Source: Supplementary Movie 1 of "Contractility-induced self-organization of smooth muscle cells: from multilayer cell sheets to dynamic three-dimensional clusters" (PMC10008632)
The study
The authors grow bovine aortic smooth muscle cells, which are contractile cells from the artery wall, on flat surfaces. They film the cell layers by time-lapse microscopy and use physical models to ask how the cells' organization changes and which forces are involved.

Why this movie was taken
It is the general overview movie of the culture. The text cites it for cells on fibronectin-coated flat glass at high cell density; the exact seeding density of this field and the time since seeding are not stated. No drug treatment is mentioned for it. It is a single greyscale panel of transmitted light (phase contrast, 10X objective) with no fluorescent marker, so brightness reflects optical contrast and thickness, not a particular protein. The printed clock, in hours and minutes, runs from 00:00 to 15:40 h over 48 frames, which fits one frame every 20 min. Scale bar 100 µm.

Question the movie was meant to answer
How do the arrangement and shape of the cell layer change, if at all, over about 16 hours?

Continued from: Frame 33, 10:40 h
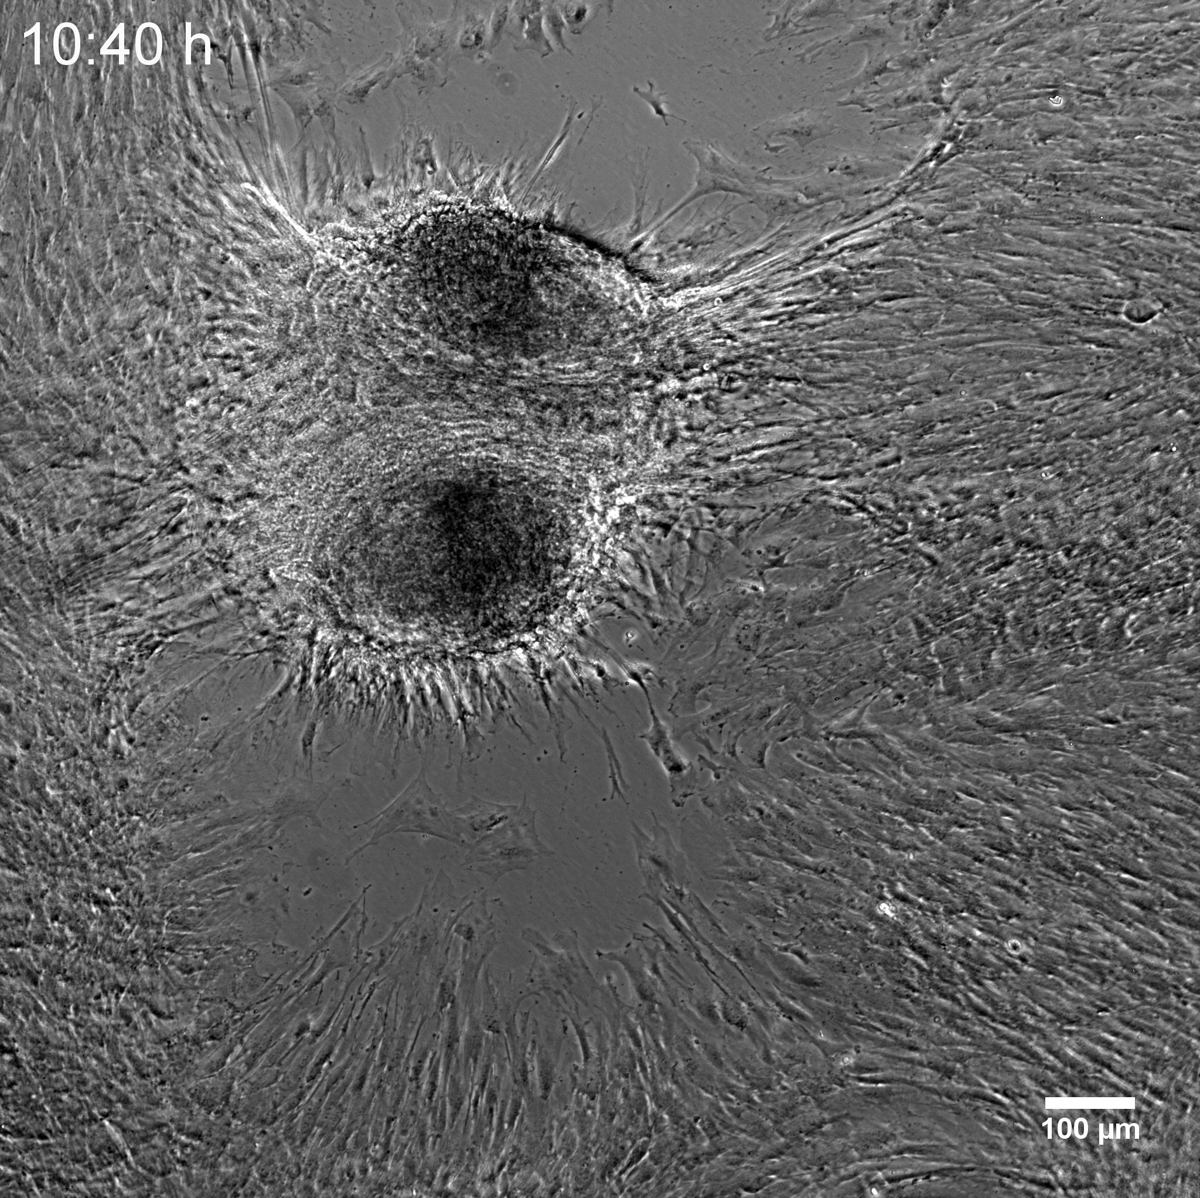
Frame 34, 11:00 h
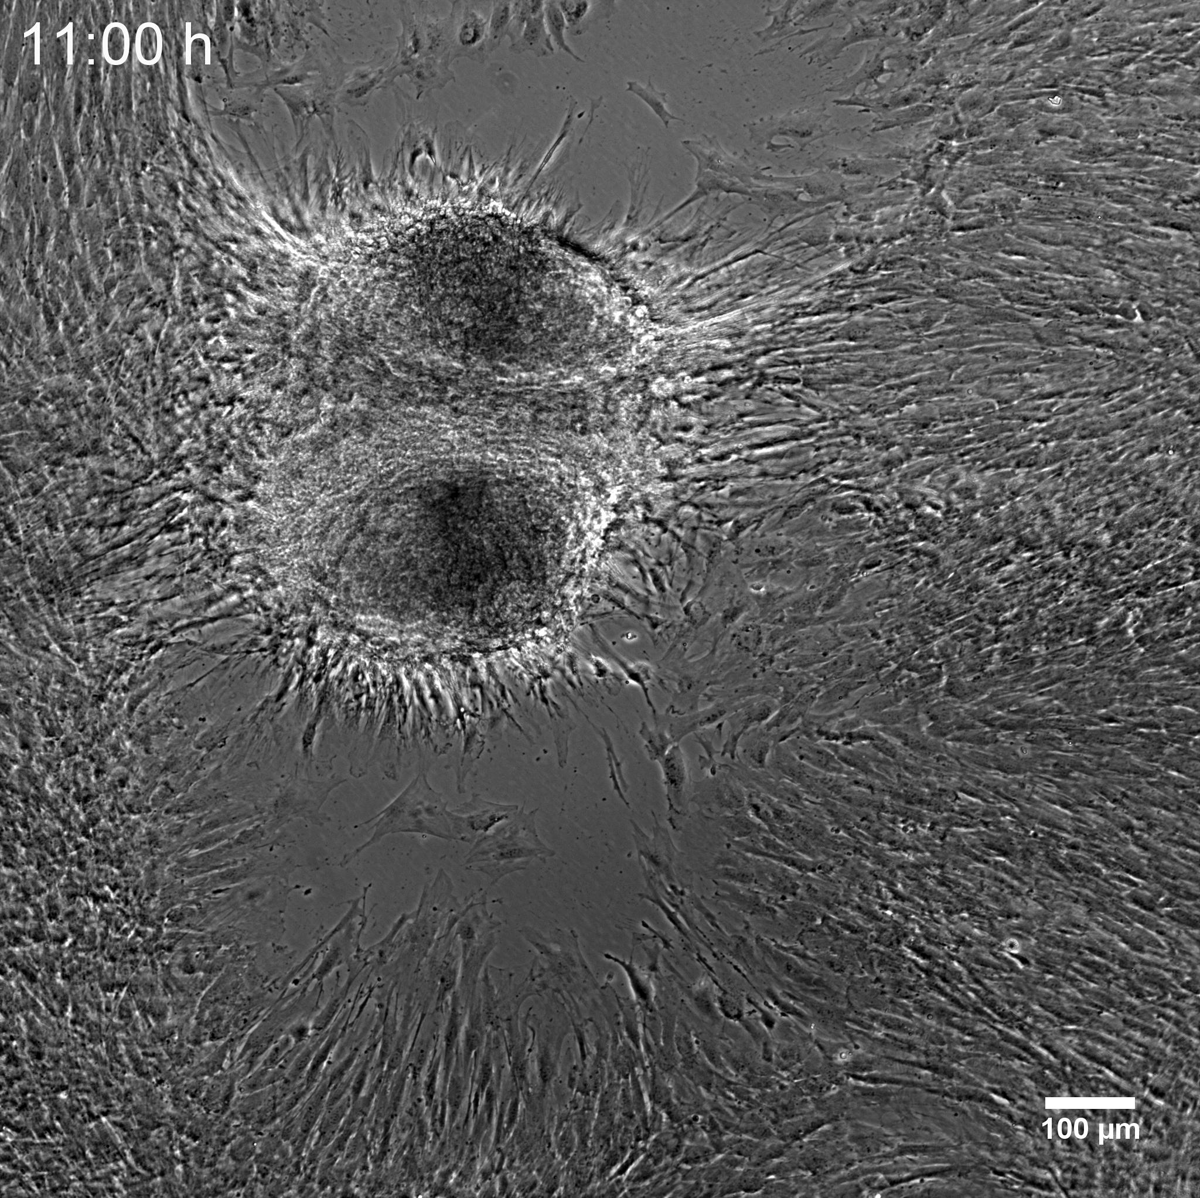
The upper mound loses its last narrow tether on the right, a failure that fits load having concentrated there. By 11:00 the taut band to the distant anchor is gone, and a short, crumpled ridge of tissue lies near its outer end, probably part of the band that sprang back after breaking or detaching. The freed corner rounds off and moves only about 25 µm toward the lower mound, so little unbalanced tension probably remained on this side. A broader fan of cells still joins that flank to the right-hand stream and probably now shares the load.

On the left, the long strands at the torn corner disappear, leaving flattened cells in an enlarged clearing, while a thick bundle beside them still holds. Both cores hardly move and the transverse bridge bands persist, so the paired mounds are near a new balance. The upper fringe looks denser and points into the gap, consistent with early spreading, but the gap stays open.

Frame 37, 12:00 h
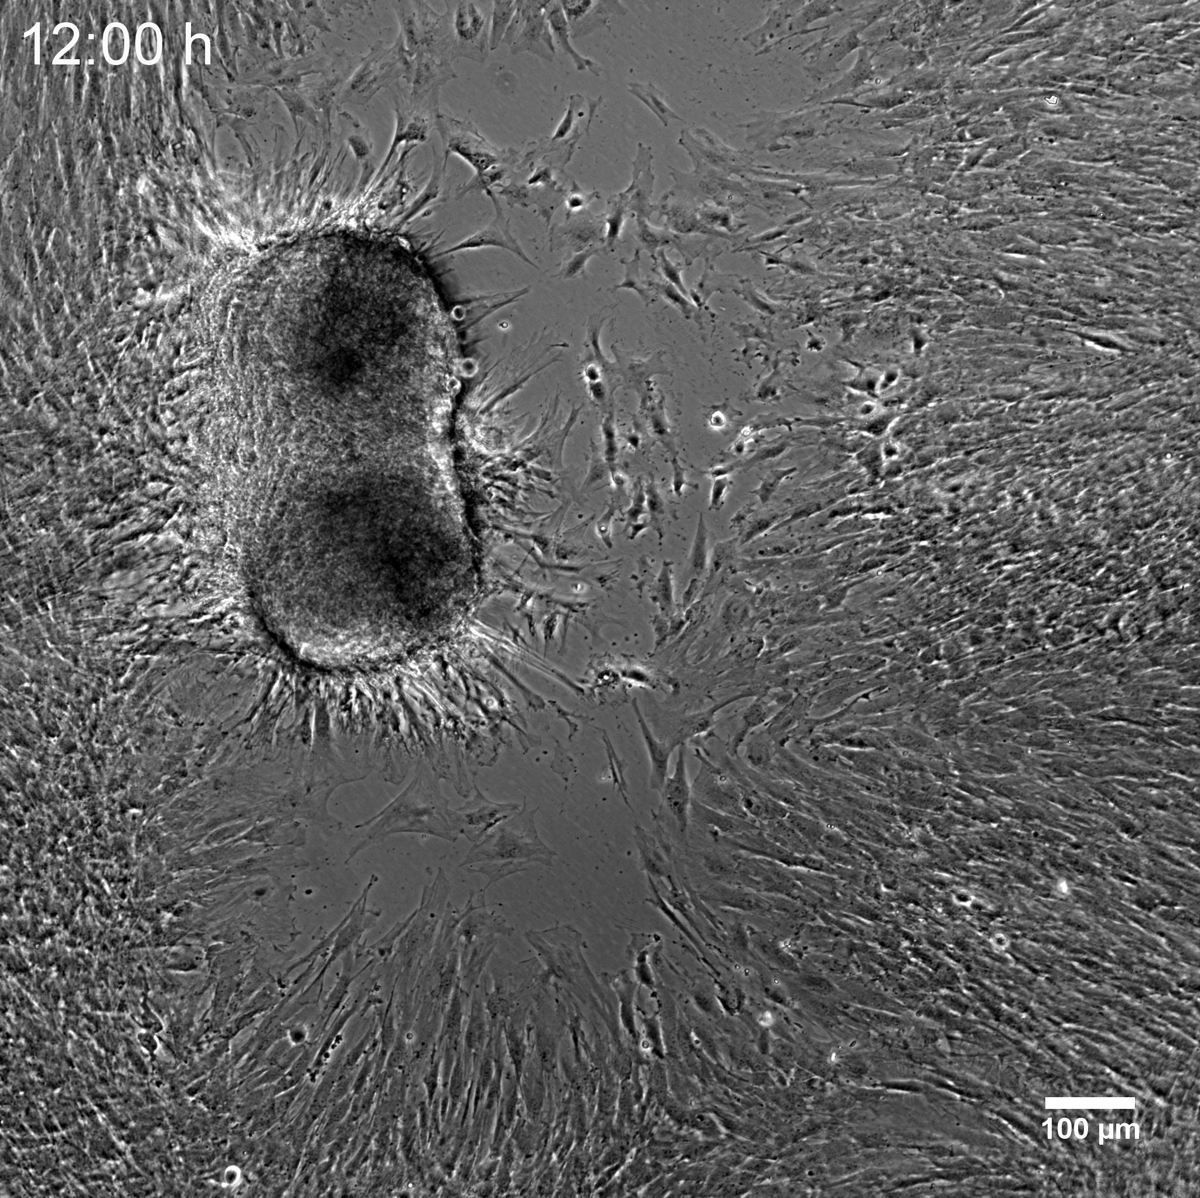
The paired mounds lose their right-hand anchorage and snap together toward the side that still holds, so the balance noted at 11:00 was only temporary. The right fan narrows while its corner creeps about 35 µm inward by 11:40, and the upper-left bundle crumples back. Then, within 20 min, the whole right flank lets go and recoils roughly 160-170 µm, and the upper and lower cores move about 120 and 75 µm leftward. This speed again favours release of stored tension over crawling.

The tissue is now one smooth, bean-shaped body. At the waist its width falls by roughly a third or more, while its length changes little and core spacing falls only by about 15%, so it shortens mainly along the axis that lost its anchors. The transverse bands between the cores fade, consistent with tissue merging and relaxing there. The darker body and steep free edge fit thickening.

Scattered spread, kinked and rounded cells mark the stripped area, probably those whose basal adhesions outlasted their links to the sheet. Arms on the left and a dense lower fringe remain.

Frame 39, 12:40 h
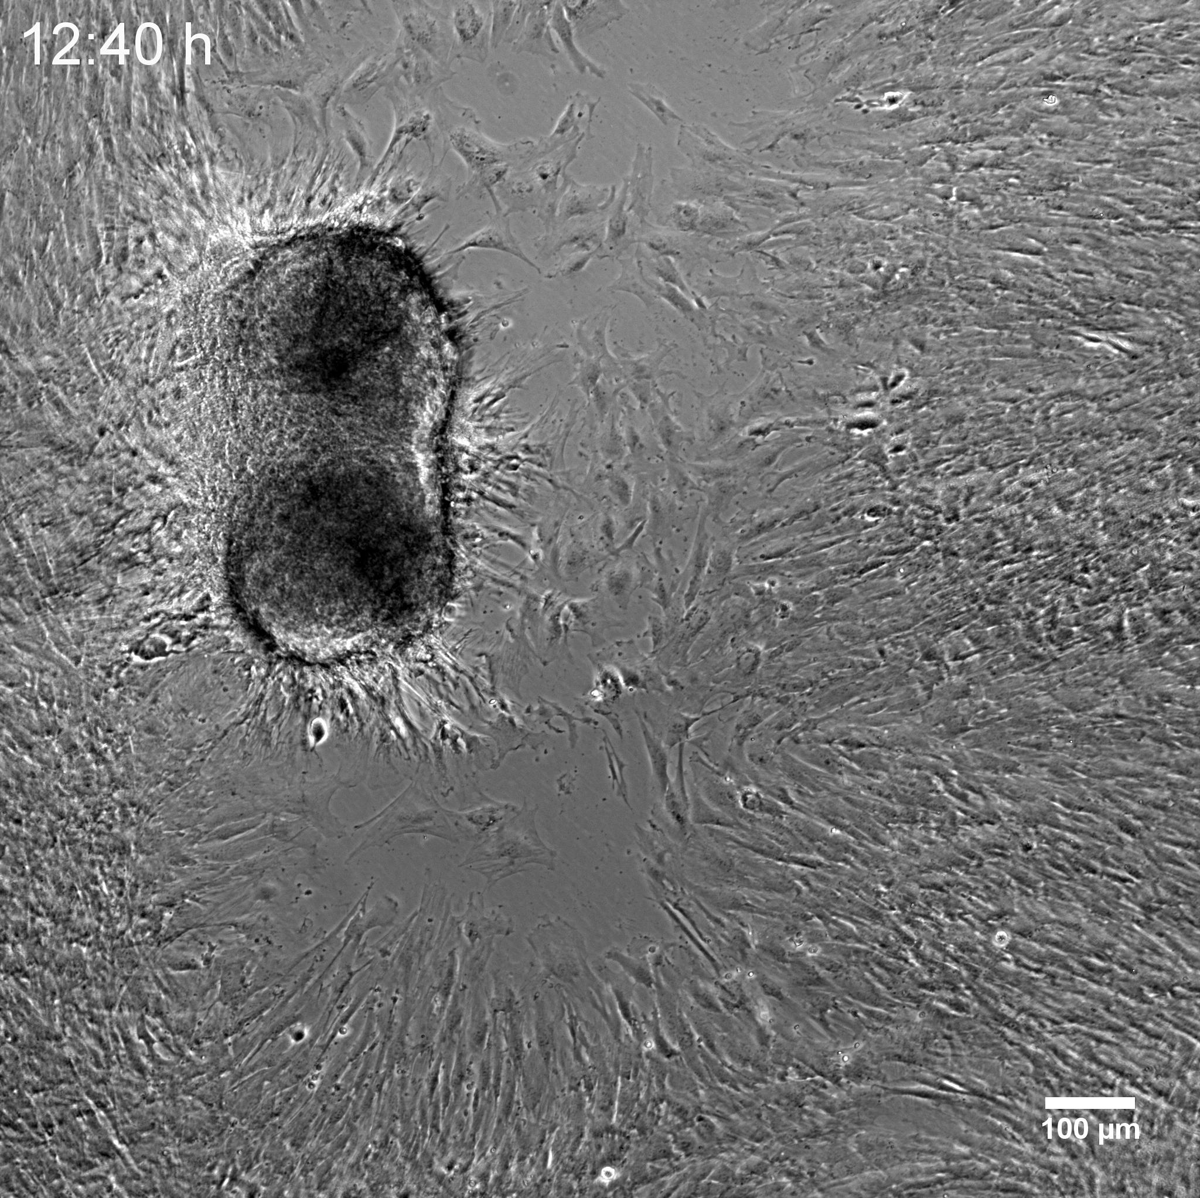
The merged body is near rest, and the stripped area around it begins to recover. The cells left behind on its right respread: those that were kinked, narrow or rounded at 12:00 are progressively broader and flatter by 12:40, with thin edges on the glass. They have probably rebuilt integrin adhesions after losing the sheet's pull, so the exposed surface still supports attachment. Clearings persist, and little directed migration into them is evident.

The lower half still moves about 30 µm leftward while the upper free edge hardly shifts. Strands tethering its lower-right corner to a clump in the clearing vanish after 12:20, yet no large recoil follows, consistent with little remaining tension on this side. At the lower-left flank, arms thin and a cell cluster curls, perhaps the next anchor loosening. The left arms otherwise hold.

The body darkens with little narrowing, so slow thickening is possible, but overall contrast also changes. A newly rounded cell in the lower fringe may be dividing or losing grip.

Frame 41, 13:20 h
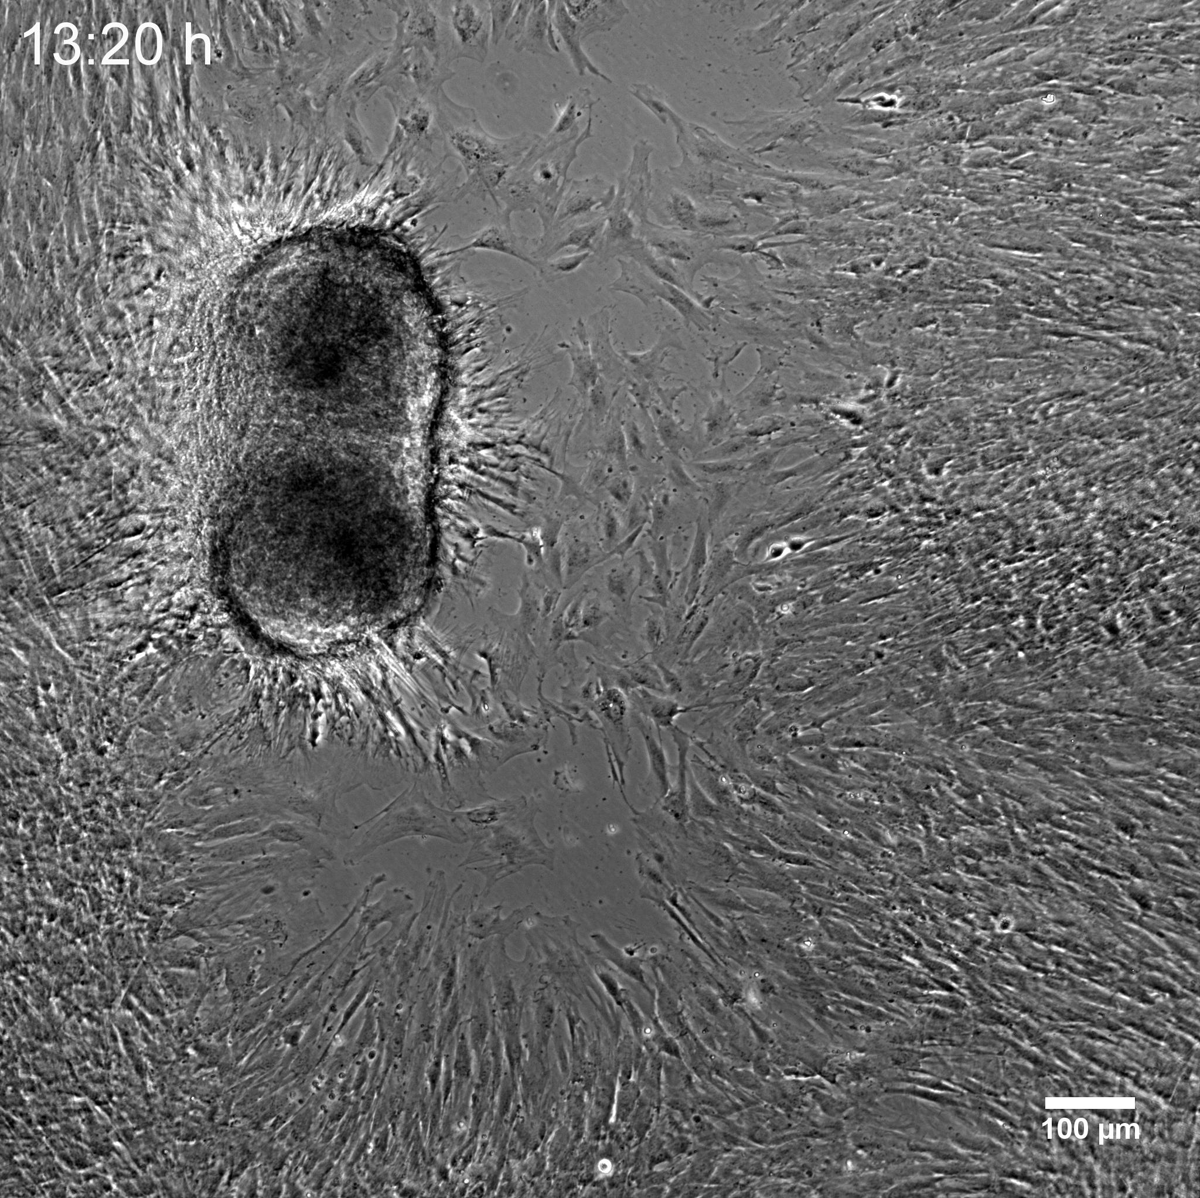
The merged body now creeps instead of snapping: it shifts roughly 15 µm toward its left-hand arms, with little narrowing and no abrupt recoil, so it is probably close to force balance. The outer tips of the right-hand fringe largely hold their places while the rim withdraws. The fringe therefore becomes longer and more conspicuous, especially beside the upper half, as its cells are drawn out, spread, or both. The waist shallows slightly, consistent with slow rounding by cortical tension and tissue cohesion.

At the lower-left flank, the curled cluster flattens and the arms still hold, which weakens my suggestion that this anchor was failing.

The cell layer keeps repairing itself around the body. The compact clump in the right clearing respreads by 13:20. The rounded lower-fringe cell becomes a pair by 13:00, so it was dividing. At the margin of the right-hand stream, another is round at 13:00 and paired at 13:20. Division and respreading thus continue. The clearings remain open, but the lower one, about 89,000 µm² of smooth area, has lost roughly a third of its extent at 07:40 as flat cells spread in from its far and left edges.

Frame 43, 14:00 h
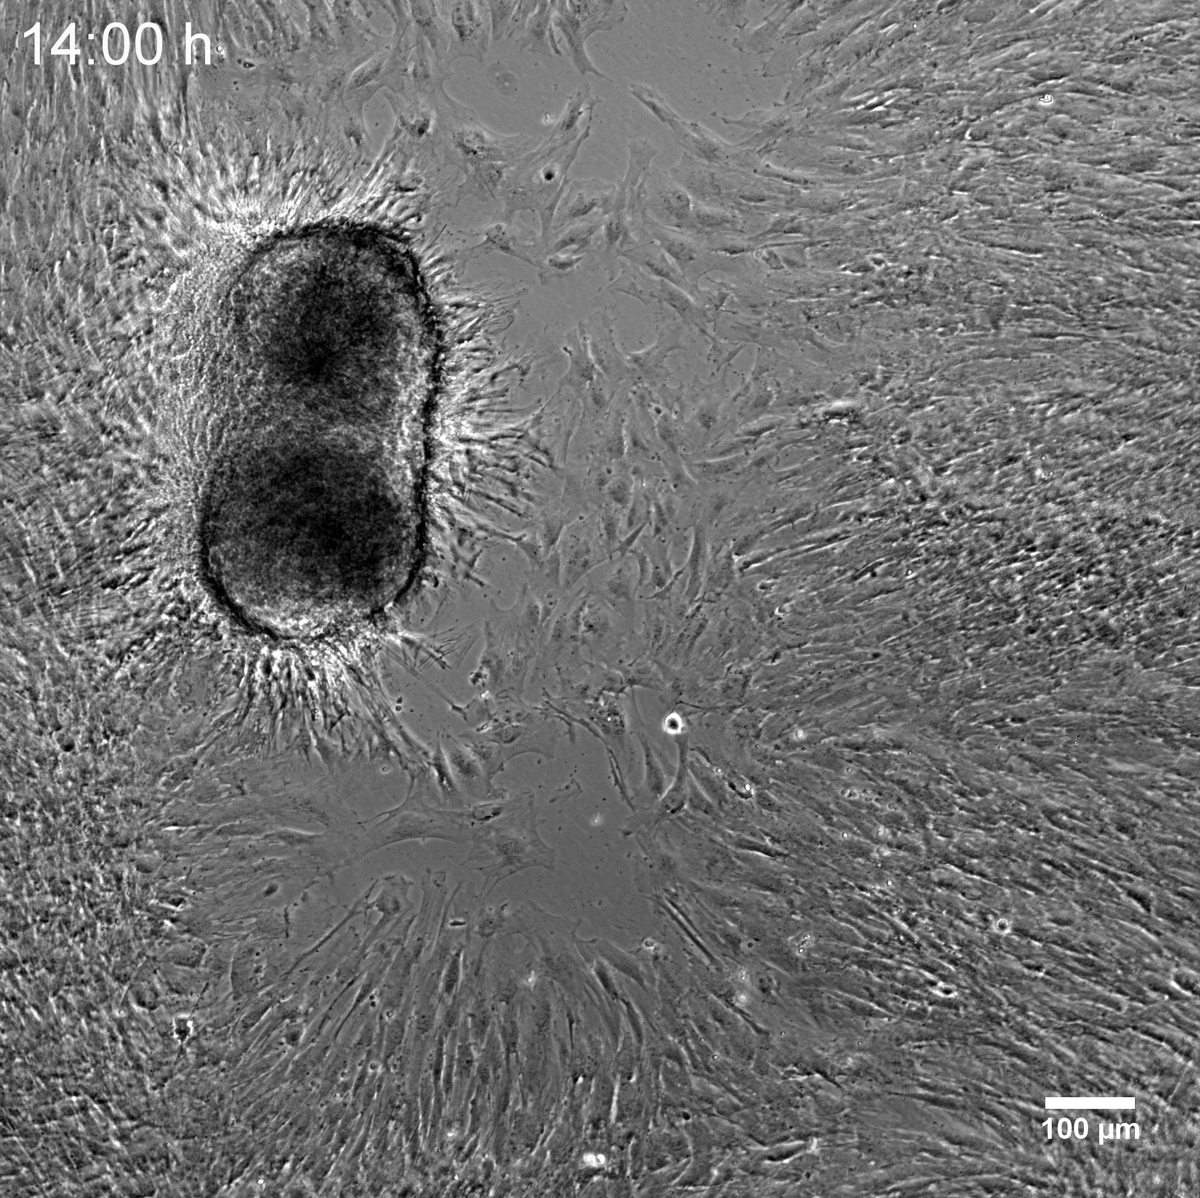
The merged body loses one more anchor, but with only a small recoil, so little unbalanced tension probably remained there. At its lower-right corner, the fan of fringe cells still stretches into the clearing at 13:40 as straight, taut-looking strands. By 14:00 most of it has gone, leaving a few thin processes and flat cells near its former outer tips. The fan probably narrowed and broke or slipped, which supports the idea that the drawn-out fringe was under load. The lower end then rises about 15-20 µm toward the upper lobe, while the lower half continues its slow drift of similar size toward the left-hand arms. The right-hand fringe and both lobes otherwise persist.

Cells in the surrounding layer keep turning over. The pair at the right-hand stream's margin has flattened by 13:40, and a round cell near the lower edge appears as a pair by 14:00. Beside the lower clearing, another rounds up by 13:40 and stays round, either in mitosis or losing grip. The clearings remain open.

